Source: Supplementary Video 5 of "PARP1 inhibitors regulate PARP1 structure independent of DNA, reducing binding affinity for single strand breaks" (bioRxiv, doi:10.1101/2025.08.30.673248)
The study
The authors use atomic force microscopy (AFM) to image single molecules of the DNA-repair enzymes PARP1 and PARP2, with or without inhibitors and without DNA, and ask whether the compounds alter protein shape and mobility. PARP2 lacks the large DNA-binding domain of PARP1.

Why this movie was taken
It is the untreated PARP2 recording, for comparison with untreated PARP1 and with talazoparib-treated PARP2. The sample is purified recombinant human PARP2 adsorbed to mica, with no cells and no fluorescence. Colour reports height above the mica (0 = mica; bar -0.5 to 2.5, nm according to the Methods), from black to white; raised features of protein size are read as PARP2 molecules. Single panel, scanned line by line at 300 lines/s, 256 x 256 pixels, at room temperature. Scale bar 40 nm. The printed clock reads 0.00 s in the first frame and 122.90 s in the last. Unsure: identification rests on the caption and text, as no label names the protein; the file may join several recordings, so the clock may restart and the field may change.

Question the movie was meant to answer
What shape do individual untreated PARP2 molecules have, and how much, if at all, does each outline change over time?

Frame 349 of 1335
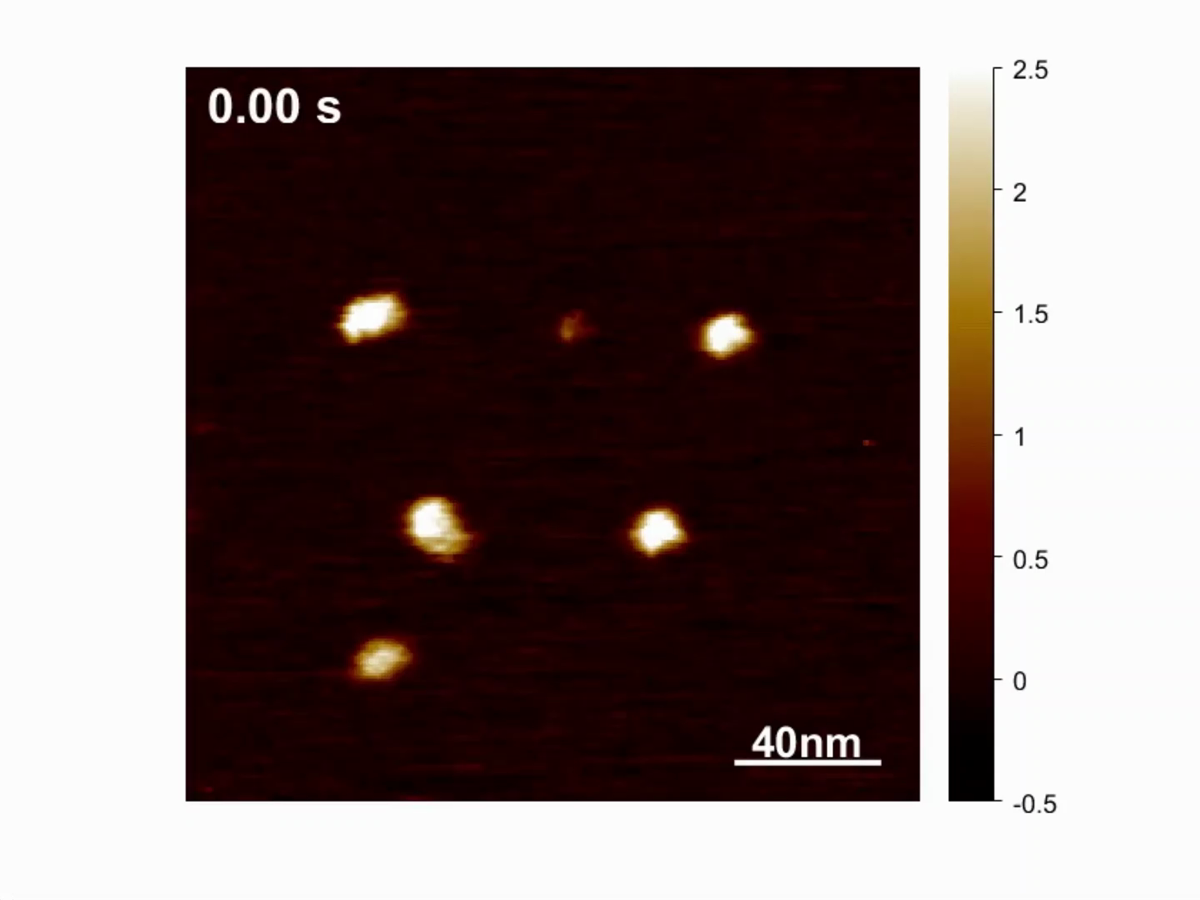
PARP2 is a DNA-break sensor. From other work, it has a short, flexible N-terminal tail, a WGR domain that grips broken DNA, and a catalytic region in which a helical subdomain restrains the ADP-ribosyltransferase fold. Binding a break loosens that restraint, so NAD+ can enter and the enzyme can build poly(ADP-ribose) chains that recruit repair factors. With no DNA here, PARP2 should be in its autoinhibited state, and any movement would reflect thermal flexibility and contact with mica rather than catalysis. The recording tests how much each untreated molecule changes shape, as a baseline for talazoparib, which occupies the NAD+ pocket.

At the start, five well-separated PARP2 molecules sit on the mica as compact globules about 12 to 19 nm across, widths that the AFM tip exaggerates. None shows the long extensions expected of an opened chain of domains. They are not identical: two are nearly round, the upper-left one is elongated, the central one has a lower shoulder beside its tall core, and the lowest stands only about 2 nm high. These differences may reflect orientation or domain arrangement; dimers are also possible for the larger ones. A sixth, roughly 1 nm high particle is probably a fragment or a weakly held protein. One frame cannot show mobility.

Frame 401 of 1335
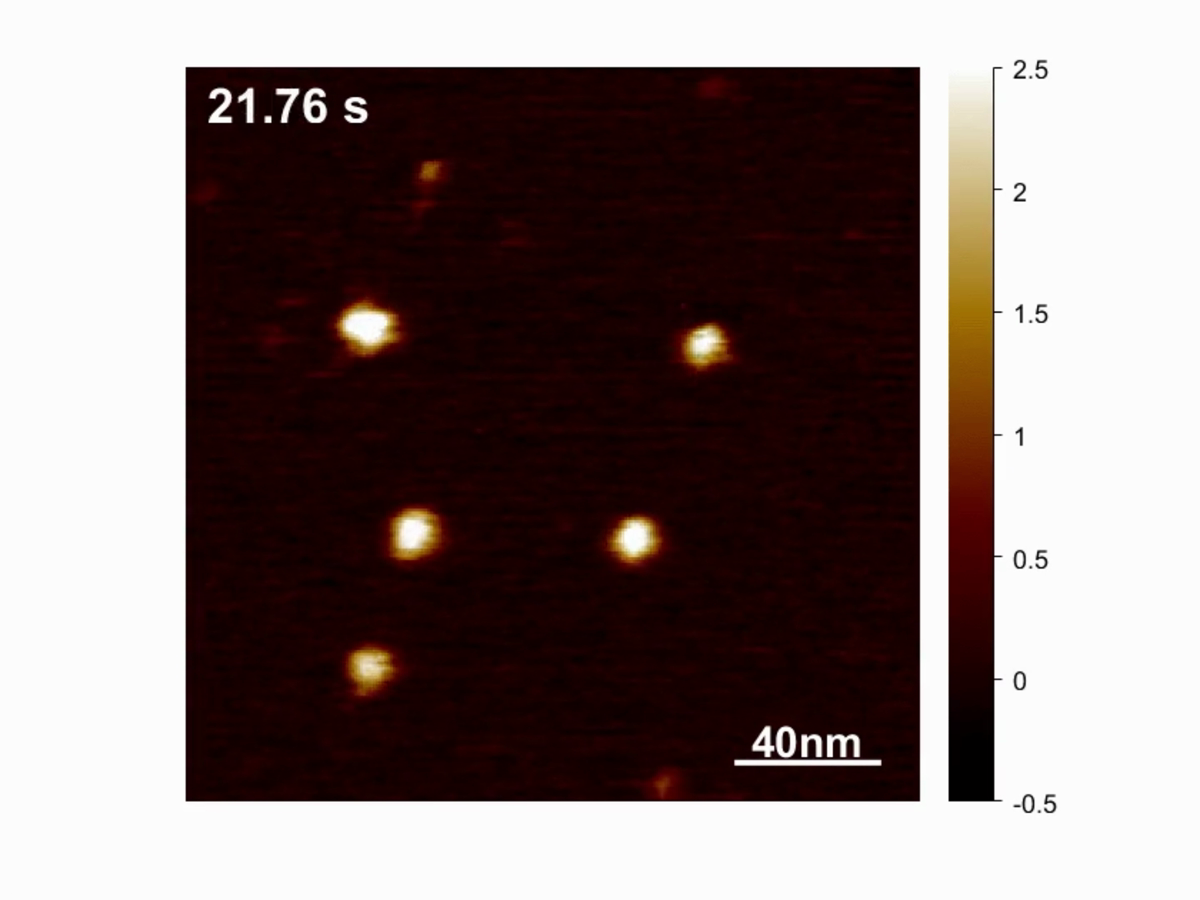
PARP2 stays compact without DNA, but one molecule reorients on the mica. The upper-left molecule keeps its elongated outline, about 20 by 12 nm, lying the same way until 14.08 s. Its long axis then swings toward upright at 15.36 to 16.64 s, it looks bent into two unequal lobes at 17.92 s, leans the other way at 19.20 s, and is shorter and rounder by 21.76 s. Its footprint is about 190 nm² both before and after, so it changed arrangement without losing material. Its WGR and catalytic regions may have swung about their linker; in solution, full-length PARP2 behaves as separate domains on flexible linkers (PMC5052650). Rolling on the mica, a changed contact between two subunits of a dimer, or a push from the tip could look the same, so this is not evidence that autoinhibition was released.

The central molecule has lost its low shoulder by 2.56 s and stays nearly round, so that shoulder was probably a transient domain position or a loosely attached particle. All five read lower at 1.28 s and recover, more likely tip force than a shared change of fold. The other three change only slightly, and the lowest remains about 2 nm tall. All five shift in broadly the same direction, mainly stage drift rather than diffusion. The small particle left its site, and similar low ones appear briefly elsewhere, consistent with weak binding.

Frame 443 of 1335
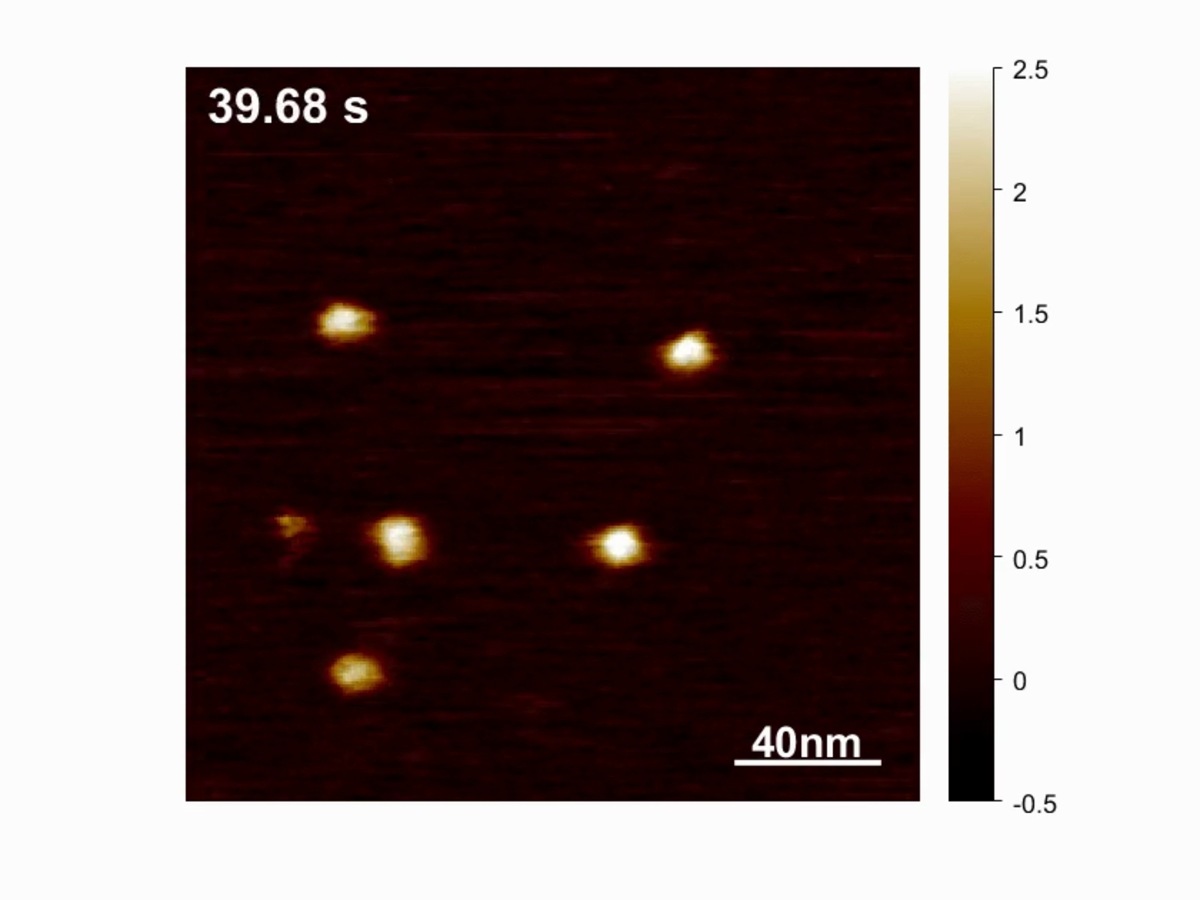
The upper-left PARP2 particle loses about a third of its measured volume within one scan, while the other four stay compact. It first turns to and fro without shrinking, two-lobed at 25.60 s and square-ended at 28.16 s, and still has its full footprint of about 195 nm² at 29.44 s. At 30.72 s it covers about 145 nm², with only a streak just below it, and it stays small to 39.68 s, its centre shifted away from the lost side relative to its neighbours. A loss this abrupt and lasting weakens my earlier idea of domains swinging on their linker: this was more likely two associated molecules, or one with an attached fragment, that separated. Domain rearrangement or tip-induced detachment remains possible.

A particle about 1 nm high was already approaching from the other side before the loss, roughly 29 nm away at 29.44 s and 20 nm at 30.72 s, so it is not the lost piece. It nearly touches the molecule at 32.00 s. A similar one lies below from 34.56 s and beside the central molecule by 38.40 s, perhaps the same weakly bound particle hopping past.

The upper-right molecule, slightly smaller around 21.76 to 29.44 s, regains its earlier size from 30.72 s. The rest show only small edge and height changes, so intact PARP2 still looks globular.

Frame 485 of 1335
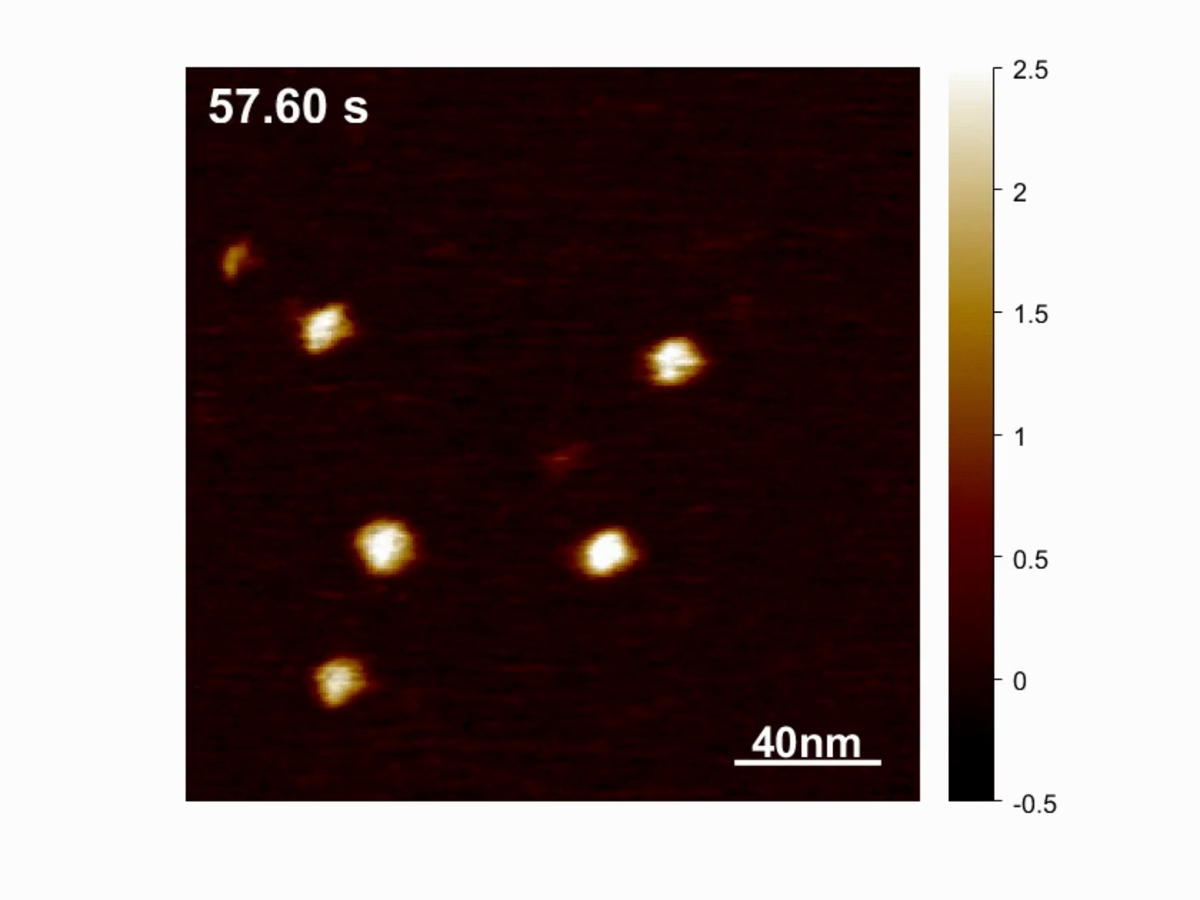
Untreated PARP2 holds its compact fold through this interval, changing outline only by a few nanometres. The central molecule is slightly drawn out at 48.64 s and nearly round again by 57.60 s, while the upper-left one goes from lying flat to tilted. Such reversible changes fit domains jostling about flexible linkers, or molecules rocking on the mica, without any lasting opening. The five keep nearly the same spacing as they drift together, so they are firmly adsorbed. The upper-left molecule never regains its lost lobe, which supports separation of an attached piece over a reversible bend.

Most molecules, including the lowest, read taller by the end. A shared rise is more likely lighter tip force than synchronous conformational change, and it also makes me less sure that the upper-right molecule reoriented earlier.

A low particle appears beside the upper-left molecule, vanishes at 48.64 s, then shows up above it and to its side. It probably binds and releases repeatedly, perhaps as a protein fragment, but it could be several particles.

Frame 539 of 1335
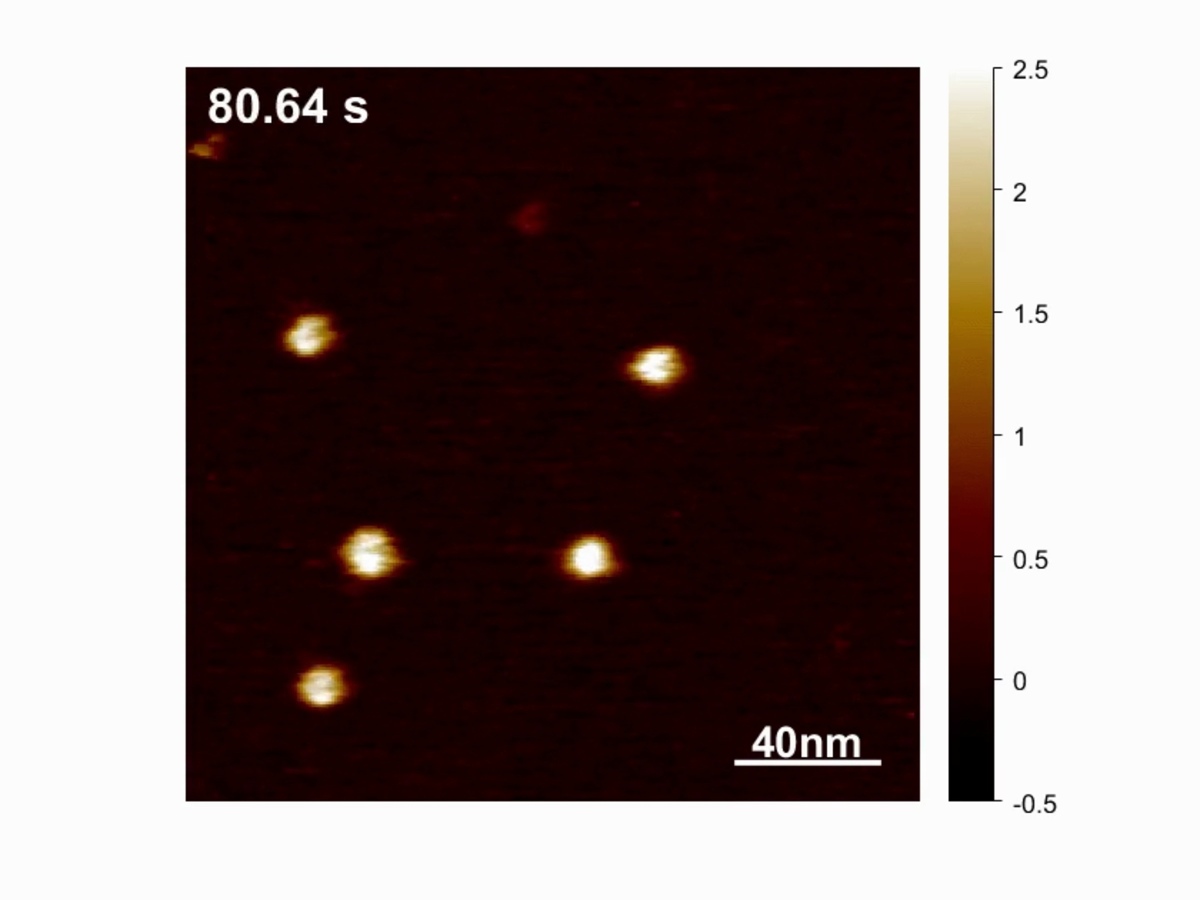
Untreated PARP2 stays folded and firmly held: over 23 s the five molecules drift together by about 5 nm, while their spacing stays within about 1 nm. Their outlines only fluctuate. The upper-left molecule is elongated and tilted until about 68 s, then rounder on average, though it lengthens again at 75.52 to 76.80 s; its footprint never grows back to what it was before it lost material. It has probably rocked on its mica contact or shifted its domains slightly. The others bulge by a few nanometres and recover. This fits an autoinhibited enzyme whose domains jostle but do not open, although heights above 2.5 nm saturate the scale and could hide changes at the tops. The lowest molecule remains the shallowest, which suggests a lasting difference in orientation or composition.

The low particle is gone from beside the upper-left molecule by 61.44 s. A similar one appears near the corner from 69.12 s, moves roughly 17 nm inward by 76.80 s and is back near the edge at 80.64 s. Such hopping suggests much weaker adsorption, but fainter patches appear elsewhere, so several particles may be involved.

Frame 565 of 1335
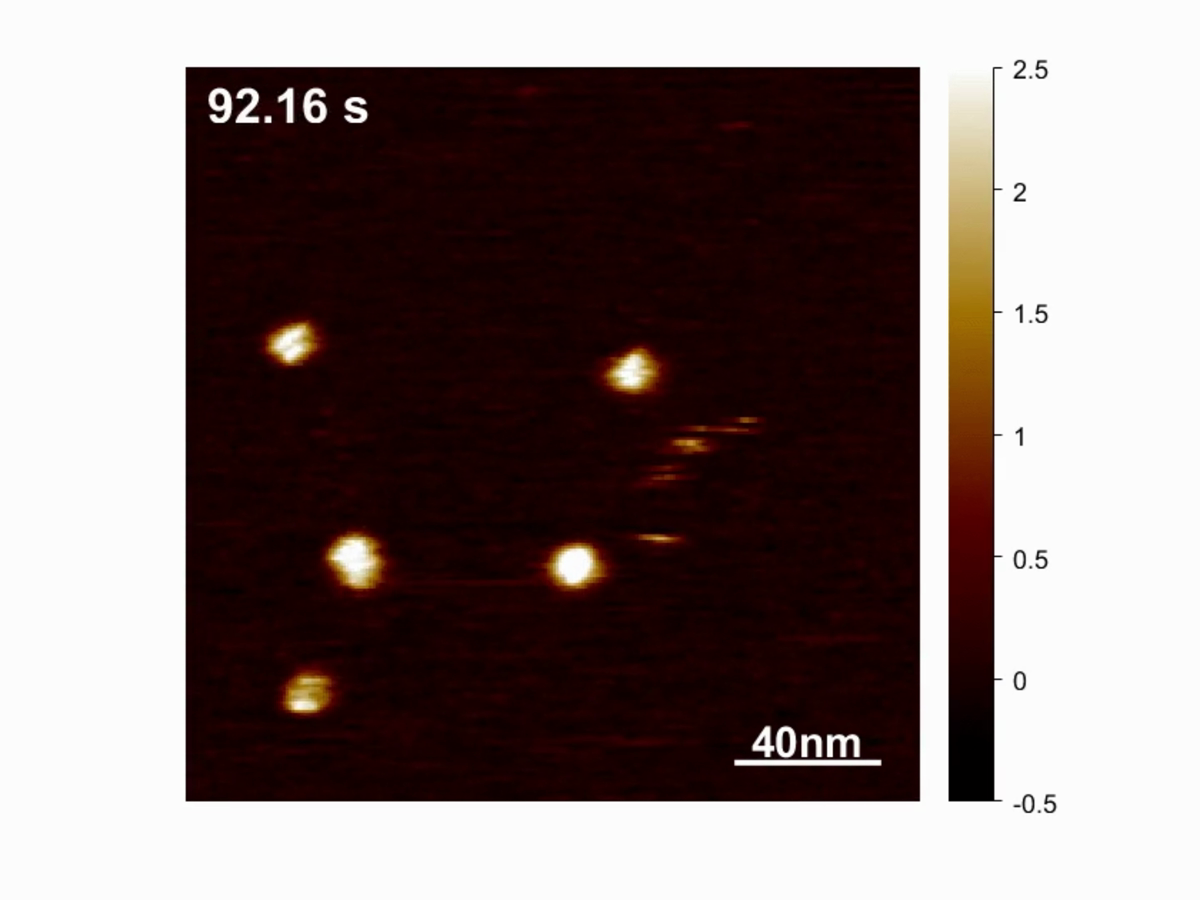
Untreated PARP2 keeps its compact fold through this interval, with outlines that change and recover by a few nanometres from one scan to the next. The upper-left molecule looks notched at 83.20 s only; by 84.48 s it is a tilted oval again, and it then alternates between rounder and more elongated forms up to 92.16 s without a trend. Such brief changes are expected if it rocks on the mica or its domains jostle, but scan noise contributes too. The upper-right molecule narrows from a wide to a roughly triangular outline. It also creeps about 2 to 3 nm relative to its neighbours, beyond the shared drift, so it probably pivots or slides slightly, although scan distortion could contribute. The lowest molecule stays shallow without shrinking in outline.

The low particle near the corner is gone by 83.20 s. At 92.16 s, short, disconnected line segments step between the upper-right and central-right molecules, probably one weakly bound particle that moved while being scanned. Its identity is unknown, and none of the five molecules shows a matching loss.

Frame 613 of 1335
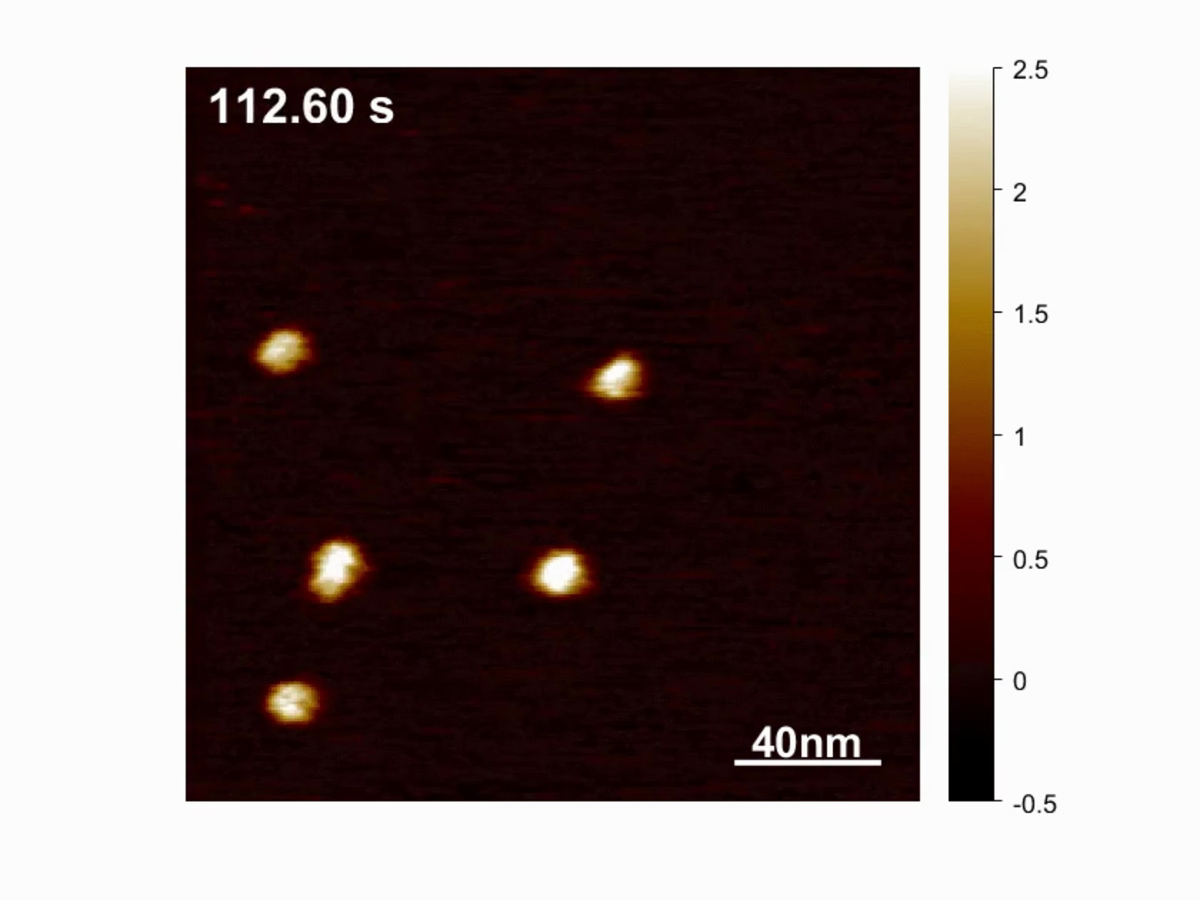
A mobile protein visits one anchored PARP2 after another, while all five stay in place and compact. At 93.44 s a lobe touches the upper-left edge of the central-right molecule and a separate particle lies between it and the central one; at 94.72 s a ledge caps the central molecule. At 96.00 s a protein about 2 nm or more high rests to the right, and at 97.28 s streaks lead out from the upper-right molecule. That molecule then covers about 220 nm² at 98.56 s instead of its usual 130 nm², mostly by extending downward, and at 99.84 s it is back to size with streaks just beside it. Brief contact, lasting about one scan, explains this better than reorientation, though no joint is resolved and the tip may help push the visitor along. Its height weakens my earlier fragment idea, at least for this particle: it could be another loosely held PARP2 that reads low when it moves during scanning.

The upper-right molecule then keeps a tilted outline. The molecule just above the lowest one is rounded at 108.80 s but narrower with a lower lobe at 110.10 s and again at 112.60 s, perhaps from rocking or a domain shift. The upper-left and lowest molecules fluctuate without spreading, still consistent with folded enzyme.

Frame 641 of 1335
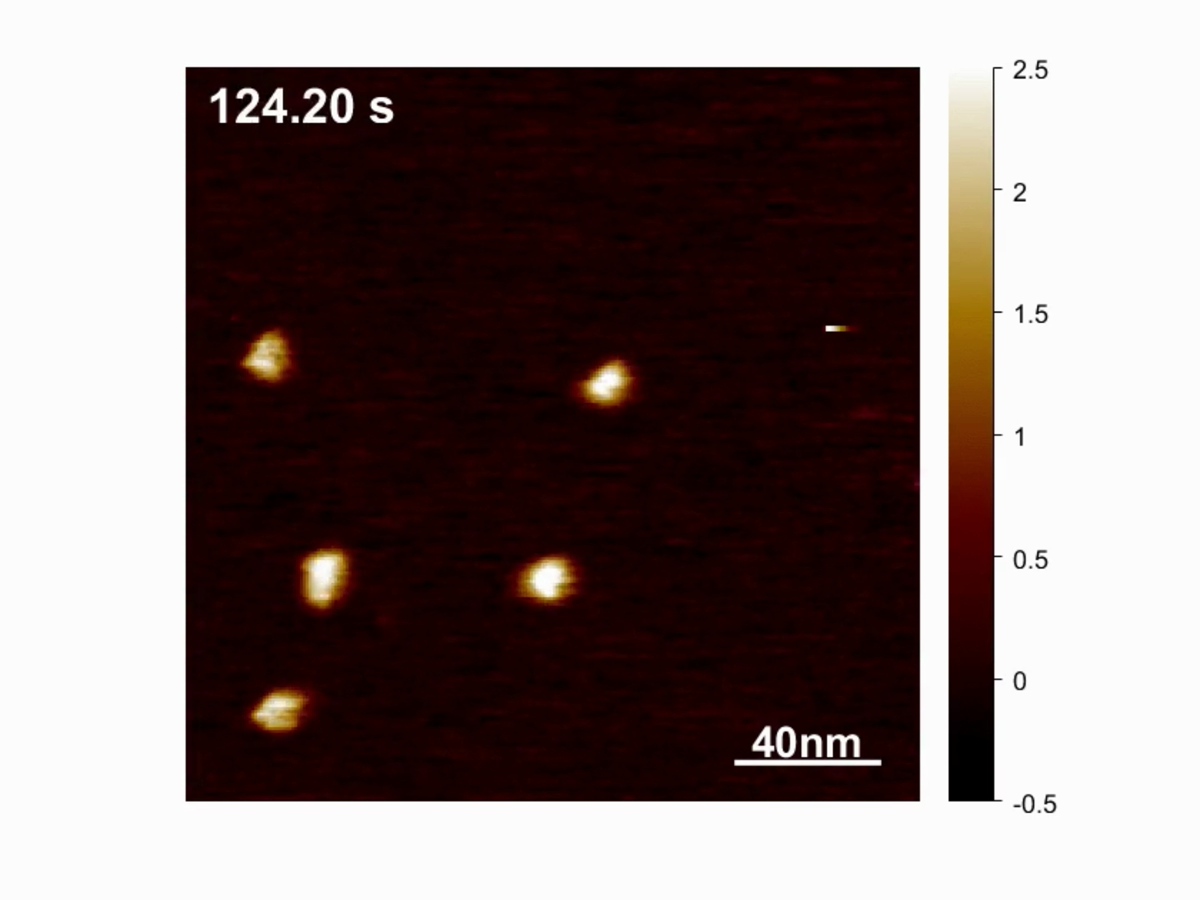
Untreated PARP2 stays folded, but some molecules hold a changed outline for several seconds rather than only flickering. The molecule just above the lowest remains elongated to 124.20 s, so its new outline persists, although the lower lobe is less distinct. The upper-left molecule goes from a tilted oval to a roughly triangular shape by 115.20 s and largely keeps it. The lowest goes from nearly round to tilted and elongated by 119.00 s. Each has probably rocked into another resting position on mica or shifted its domains slightly; height maps cannot separate these. None opens into an extended chain, and the nearly round molecule below the upper-right one barely changes.

The upper-right molecule shows a thin projection of a few nanometres at 115.20 s, gone by 116.50 s. This could be a flexible segment such as the N-terminal tail, or a scanning streak. At 124.20 s, a high one- or two-line streak far to its right suggests a mobile protein touched only briefly, though tip instability could look the same.

